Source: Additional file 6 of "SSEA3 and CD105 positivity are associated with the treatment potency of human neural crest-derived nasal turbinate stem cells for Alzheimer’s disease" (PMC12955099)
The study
The authors test human nasal turbinate stem cells (NTSCs) from different donors, containing different percentages of SSEA3+/CD105+ (Muse) cells, in Alzheimer's disease (AD) model mice and in cerebral organoids grown from patient iPSCs.

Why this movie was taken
It is one of six raw time-lapse recordings comparing a non-AD control organoid and an AD organoid, each mock-treated or cocultured with one of two NTSC preparations. This one is AD-CO#1, from the iPSCs of a 76-year-old female sporadic AD patient (APOE3/E4), cocultured for 5-6 days with NTSCs-H, the NTSCs with the highest percentage of Muse cells. The NTSCs sat in the upper chamber of a Transwell, the organoids in the lower. The living organoid is loaded with Fluo-4 AM (green, brighter when intracellular calcium rises) and imaged on a Zeiss LSM900 confocal at 37 °C. Single channel, single panel, 60 frames. Frame interval and scale are not stated; no clock or scale bar is printed.

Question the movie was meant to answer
What spontaneous calcium activity, if any, does an AD organoid show after coculture with NTSCs-H, and how does it compare with the other conditions?

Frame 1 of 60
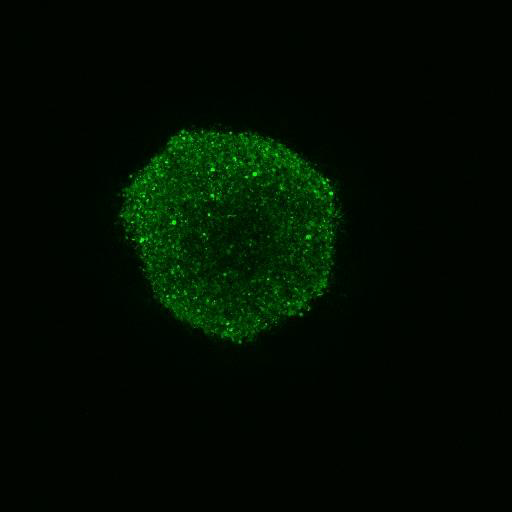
The cells here are a cerebral organoid, a ball of neural progenitors, neurons and probably some glia, grown from the iPSCs of an APOE3/E4 patient with sporadic AD. The NTSCs should not be in view: they sat across a Transwell membrane, so they can have acted on this tissue only through what they secreted. In living neurons, action potentials and synaptic input open calcium channels, giving a fast rise in calcium that pumps and exchangers then clear; progenitors and glia make slower rises, largely by releasing calcium from the ER. Fluo-4 reports both kinds. In other AD models, amyloid and tau can either overexcite neurons or silence them through synapse loss, so more activity is not automatically healthier. The recording asks whether cells fire spontaneously, and whether they do so alone or together.

At the start, cells throughout the organoid hold de-esterified dye, which implies intact, esterase-active cells, with low signal in most and a few scattered cell-like spots much brighter. Those could be cells caught in a calcium rise, or stressed cells with persistently high calcium; only their change over time will tell. The dimmer centre may simply reflect poor dye penetration and optical depth, though a less healthy core is possible.

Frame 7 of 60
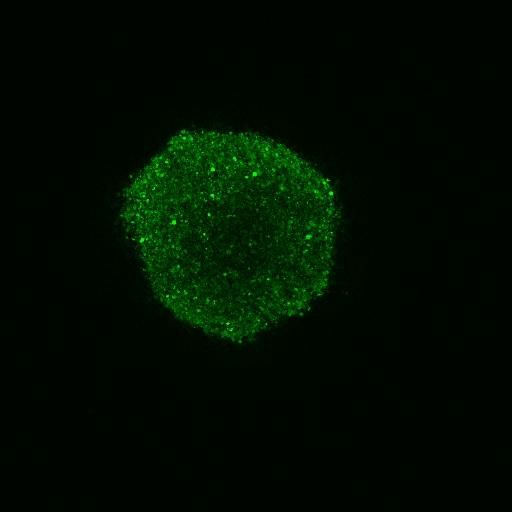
No cell clearly fires over these seven frames, and no wave or shared rise in calcium crosses the organoid. The brightest cells seen at the start hold nearly the same Fluo-4 signal throughout, and no dim neighbour joins them. This weakens the idea that they were caught in a brief neuronal transient, which should decay as pumps and exchangers clear the calcium. They are more probably cells with lastingly high calcium, perhaps stressed or dying, or cells that simply trapped more dye, because Fluo-4 brightness depends on dye load as well as calcium. One less bright cell inside the rim behaves differently: it loses about a fifth of its signal while the tissue around it holds, as if clearing a rise that began before the recording, although slipping slightly out of focus would look similar.

The dim interior brightens by about 4% as a diffuse change, and the organoid's margin dims a little. A small settling of the tissue relative to the focal plane could do both; a slow calcium rise or dye spreading inward are also possible for the interior. Quiet here does not mean silent: sparse firing, or spikes shorter than the sampling, could be missed.

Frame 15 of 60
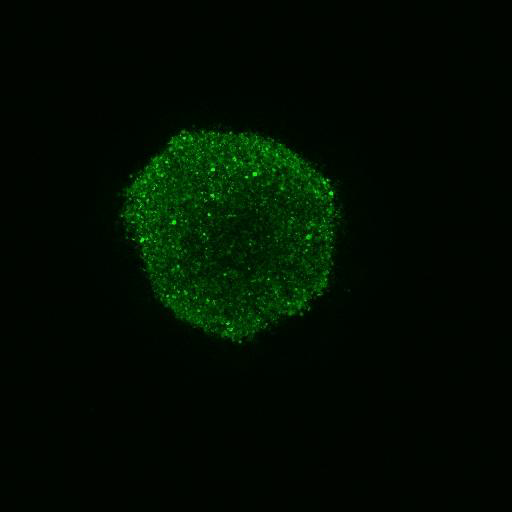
Most of the organoid stays at its calcium baseline, with no shared rise sweeping through neighbours. The brightest cells, in the outer tissue and nearer the dim centre, keep their places and almost the same Fluo-4 signal through frame 15. Fifteen frames without decay further favour lasting high calcium or heavy dye loading in those cells, although a slow glial or progenitor plateau still cannot be excluded without the frame interval.

One cell in the dim centre does change. It holds a raised signal up to frame 13 and then starts to fall, while the tissue around it does not. That is the course expected of a cell beginning to clear a long calcium plateau, though loss of dye is possible.

The interior as a whole goes on brightening slightly, without a moving boundary, while the margin on one side dims and draws inward. A slight settling or tilting of the organoid explains this at least as well as a calcium change.

So far these cells show no network-wide bursting, the pattern expected if many neurons were synaptically coupled and firing together. That could mean immature or weakened synapses, or simply a quiet stretch between bursts. It says nothing yet about what the NTSC secretions did, which needs the mock-treated AD organoid.

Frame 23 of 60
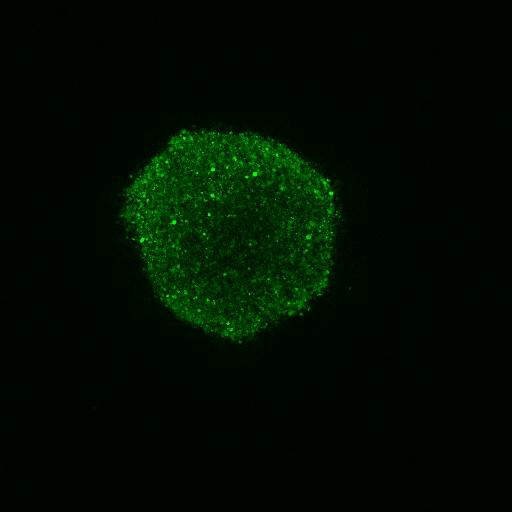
A cell in the dim centre finishes losing its raised Fluo-4 signal, ending about a quarter below its earlier level while the tissue around it holds steady. Its membrane need not have failed: a calcium plateau cleared by pumps and exchangers over about ten frames would look like this. Its rise came before or around the start of the recording, so the movie shows the recovery only. No cell makes a complete rise and recovery in this stretch, and no wave passes between neighbours. Another cell in the interior brightens gradually, by more than its surroundings do, without falling again by frame 23.

The brightest cells persist in the same places. One near the organoid's edge has dimmed by roughly a tenth since the start, beyond its frame-to-frame flicker, so its calcium may be easing down, or it may be losing dye or focus.

The persistence of the others adds one constraint. A cell whose membrane ruptured would spill its Fluo-4 and go dark, and none of the brightest cells does so. They therefore seem to be keeping their membranes sealed, which fits heavy dye loading or sustained high calcium better than cells lysing now, though early-stage injury remains possible.

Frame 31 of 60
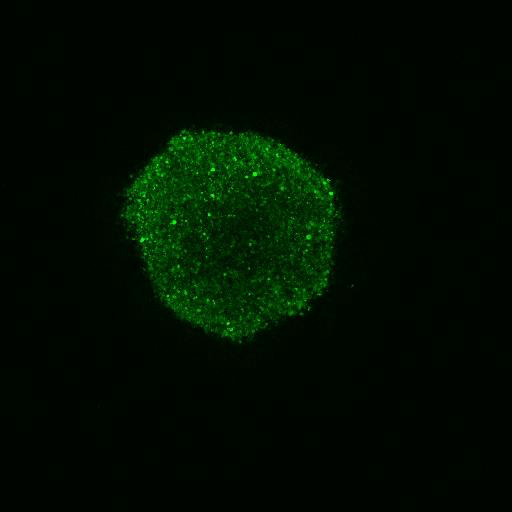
Single cells now show spontaneous calcium rises. The clearest is a cell midway between rim and centre, beside one of the lastingly bright cells: its Fluo-4 signal jumps at frame 24, peaks about 37% above its baseline at frame 27 and is nearly back by frame 31. That is a fast rise with a slower recovery, as expected when calcium enters or is released quickly and pumps then clear it. A second cell near the organoid's edge climbs from frame 26 to a lower plateau, about 15% up, and a third, close to the dim centre, starts rising at frame 30.

The three start at different times and the tissue around each stays flat, so this is activity of separate cells and not a wave or a synchronous burst. The cell type is open. In brain slices, Fluo-4 AM loads glia preferentially, and their calcium signals are larger and slower than those of neurons [PMC11727817], so rises of this size lasting many frames could come from glia or progenitors as well as from a neuron firing a train. The frame interval would help decide.

The brightest cells stay in the same places at nearly the same signal and do not recruit their neighbours, so whatever keeps them bright looks confined to each one. Persistence alone cannot separate high calcium from heavy dye loading; that would need a calibration, such as an ionophore at the end.

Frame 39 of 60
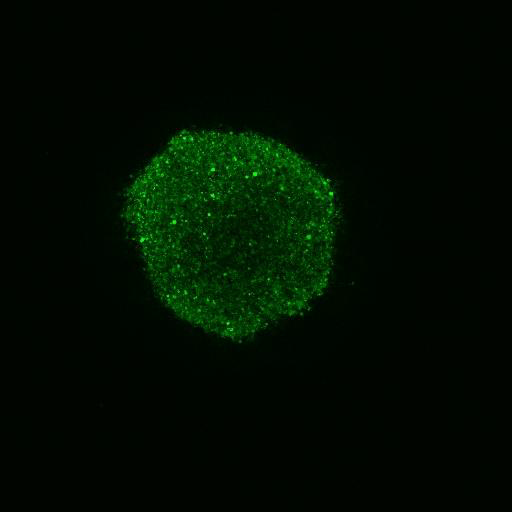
The cell close to the dim centre completes its rise and begins a slow recovery: its Fluo-4 signal peaks at frame 33, nearly 40% above its baseline, and is still raised at frame 39. The cell near the organoid's edge peaks at about the same time and is back to baseline by frame 39, after being raised for about a dozen frames. The earlier, faster cell remains quiet. Long recoveries of this kind fit store release in glia or progenitors, or a neuron whose repeated spikes add up; a single action potential should clear sooner unless the frames are very closely spaced.

Two cells reaching their peak together might suggest coupling, but they lie far apart, started several frames from each other, and no cell between them follows, so coincidence is the simpler reading.

The dimmer majority stays at its baseline. Resting calcium is held low by pumps and exchangers working against constant leak, at a cost in ATP, and a large, rapid failure of that control should lift Fluo-4 across the tissue. None appears. A gradual rise could be offset by bleaching, and the dim interior is now roughly a tenth brighter than at the start, so there a slow calcium climb cannot be separated from a shift in focal depth or dye spreading inward.

Neurons firing steadily at a low rate could also merge into a constant signal if sampling is slow.

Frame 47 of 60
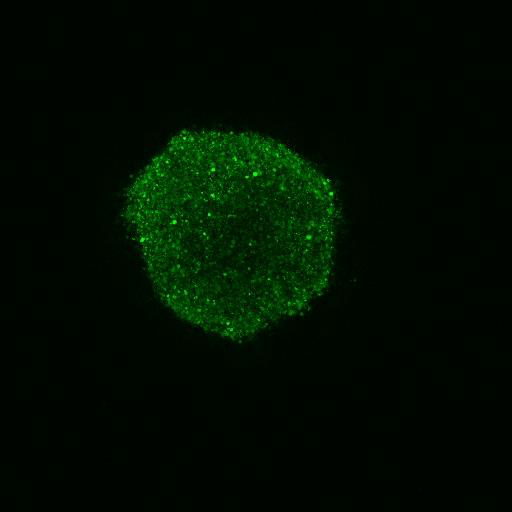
The cell close to the dim centre clears its calcium back to baseline by about frame 45, so its whole event lasts about 15 frames, roughly twice as long as the first cell's. As it settles, another interior cell starts to rise at about frame 44 and reaches about a quarter above its baseline at frame 47. A cell at the organoid's margin also brightens by nearly a fifth, peaking near frame 45, though slight movement of the margin makes that one less certain. Neighbours of these cells stay flat. The organoid is thus sparsely active, one cell at a time, with no sign that one cell's rise triggers the next.

Cell composition may contribute to this sparseness. Fluo-4 AM loads progenitors, glia and neurons alike, so a few active cells are diluted among many quiet ones, especially with the whole organoid in view and each cell covering few pixels. A large burst shared by many neurons would escape that dilution if it lasted long enough to be sampled, and none appears. The brightest cells keep their places and most of their earlier signal without spreading to neighbours.

The tissue shows no gross swelling or collapse, but its outline is not quite fixed: on one side the margin has drawn in by about 3% of the radius since the start. Slight settling, tilting or compaction could each do this.

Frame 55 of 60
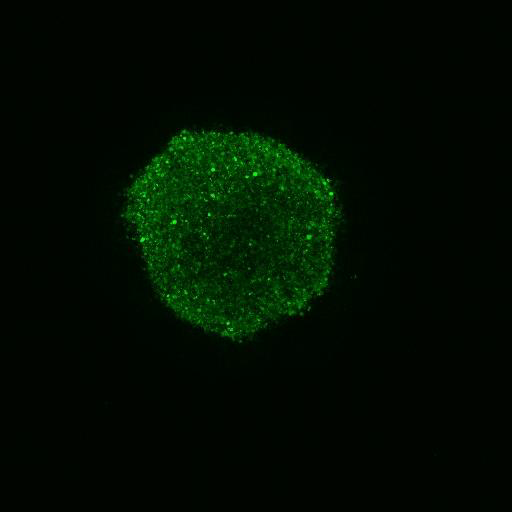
The interior cell that was rising at frame 47 now recovers: it stays raised for a few frames and returns to its Fluo-4 baseline by about frame 55, about ten frames in all. Its neighbours do not follow, so this again looks like one cell's own calcium event. No shared rise crosses the tissue, and the dim interior holds a steady level, slightly brighter than when the recording began.

The brightest cells still hold their places and most of their earlier signal. Such fixed bright points have another possible source. In other cells, AM dyes can slip into the ER, mitochondria or lysosomes before esterases trap them, and dye held there can stay bright without following cytosolic calcium. Some of the smaller points here could be such pockets, although this view cannot resolve organelles. Any dye trapped this way would also blunt the visible size of a real transient.

The lack of shared change limits large, lasting, network-wide calcium rises more firmly than small single-cell ones, some of which may lie within the flicker.

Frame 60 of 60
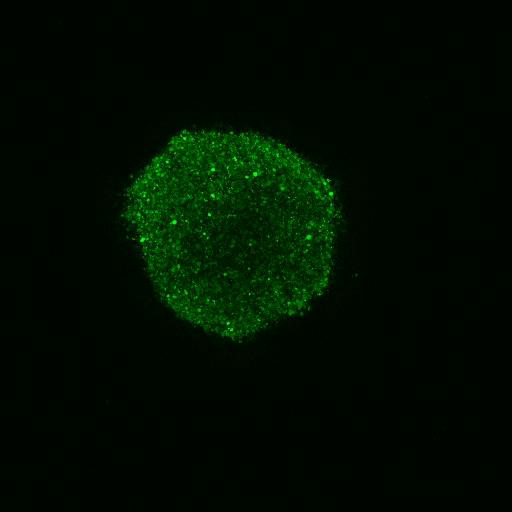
The organoid ends the recording mostly at its calcium baseline: over the last frames no new cell makes a clear rise, no wave crosses the tissue, and the brightest cells keep their places and most of their signal.

Over the whole movie, this AD organoid cocultured with NTSCs-H shows sparse, unsynchronised calcium activity. Four cells make a clear rise and recovery between frames 24 and 55, each about 15 to 40% above baseline and each lasting between about 8 and 15 frames, and one cell in the centre loses a raised signal earlier. So the dye does report calcium changes here, and at least some cells can raise and clear calcium. What the movie does not show is whether those cells are neurons, or whether the silent majority could respond; a depolarising challenge such as high potassium, and a sodium-channel blocker, would test both.

Sparse activity can be read in more than one way: NTSC secretions might have calmed overexcited neurons, failed to restore silenced ones, or changed little. Only cell-by-cell traces compared with the mock-treated AD and control organoids could decide, ideally across several organoids.

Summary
This cerebral organoid is a mixed tissue of progenitors, neurons and probably glia. Neurons normally let calcium in when they fire, progenitors and glia release it more slowly from the ER, and pumps then restore a low resting level. Fluo-4 reports both kinds of rise, but its brightness also depends on dye load. At frame 1 most cells are dim, a few are much brighter, and the interior is darker than the outer tissue.

Most cells stay at baseline from frame 1 to 60, but a few do not. A cell in the dim centre loses a raised signal between frames 13 and 24. Four other cells rise and recover: one peaks at frame 27 (about 37% above baseline), one near frame 33 (nearly 40%), one near the edge at about the same time (about 15%), and one at frame 47 (about a quarter). Each lasts about 8 to 15 frames, and neighbours stay flat, so no wave or shared burst crosses the tissue. The brightest cells keep their places and most of their signal. The interior brightens by about 12%, mostly in the first half, while the margin on one side draws in by about 3% of the radius. Elapsed time is unknown because no frame interval is given.

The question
The movie answers the first part. This AD organoid shows sparse spontaneous calcium activity after coculture with NTSCs-H: single cells rise one at a time, without synchrony. That argues against large, lasting, shared rises during the recording. It does not exclude smaller transients, events shorter than the sampling, or bursts separated by long quiet periods.

The companion recordings allow a cautious comparison, with one organoid each. Counting rises above 10% in the same way gives 4 here, 6 in the mock-treated AD organoid and 3 in the AD organoid with the other NTSCs, against 10 to 19 in the three control organoids. In the mock-treated control, where noise accounts for some of the 19, neighbouring cells near one edge also rise within a few frames of each other, which none of the cells here do. By this count the AD organoids are quieter than the controls and NTSCs-H makes no obvious difference, but brightness, noise and focal depth differ between organoids, so the count cannot establish an effect. In other work, AD organoids have been found both overexcitable [PMC6905854] and less responsive to depolarisation [PMC9109296], so whether the NTSC secretions calmed, failed to restore, or did not affect these neurons remains open.

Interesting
1. The active cells rise over a few frames and recover more slowly, and the recoveries differ between cells. They could be glia, progenitors or neurons firing trains; Fluo-4 AM favours slow glial signals in brain slices [PMC11727817]. I am confident of the events, not the cell type. Tetrodotoxin, a known frame interval and staining of the same cells afterwards would separate these.

2. A few cells stay bright throughout. They could hold high calcium under stress, carry more dye, or keep dye in organelles. I am confident of the persistence, not the cause. A ratiometric calcium dye, ionophore calibration and a cell-death stain would separate these.

3. The interior starts dimmer than the outer tissue and slowly brightens while part of the margin draws in. Poor dye penetration and optical depth probably explain the gradient, and a small settling or tilt could explain both changes, but a slow calcium rise or dye spreading inward is possible. The AD organoid with the other NTSCs shows a weaker version. Imaging a stack of planes with a calcium-insensitive dye alongside would test it.

4. No slow wave appears. In developing cortex, radial glia can pass calcium waves through IP3-driven store release and ATP [PMC4701926], so their absence might reflect few coupled progenitors, or a recording too short to catch one. My confidence in either reading is low. Longer imaging with ATP and high-potassium challenges would test it.

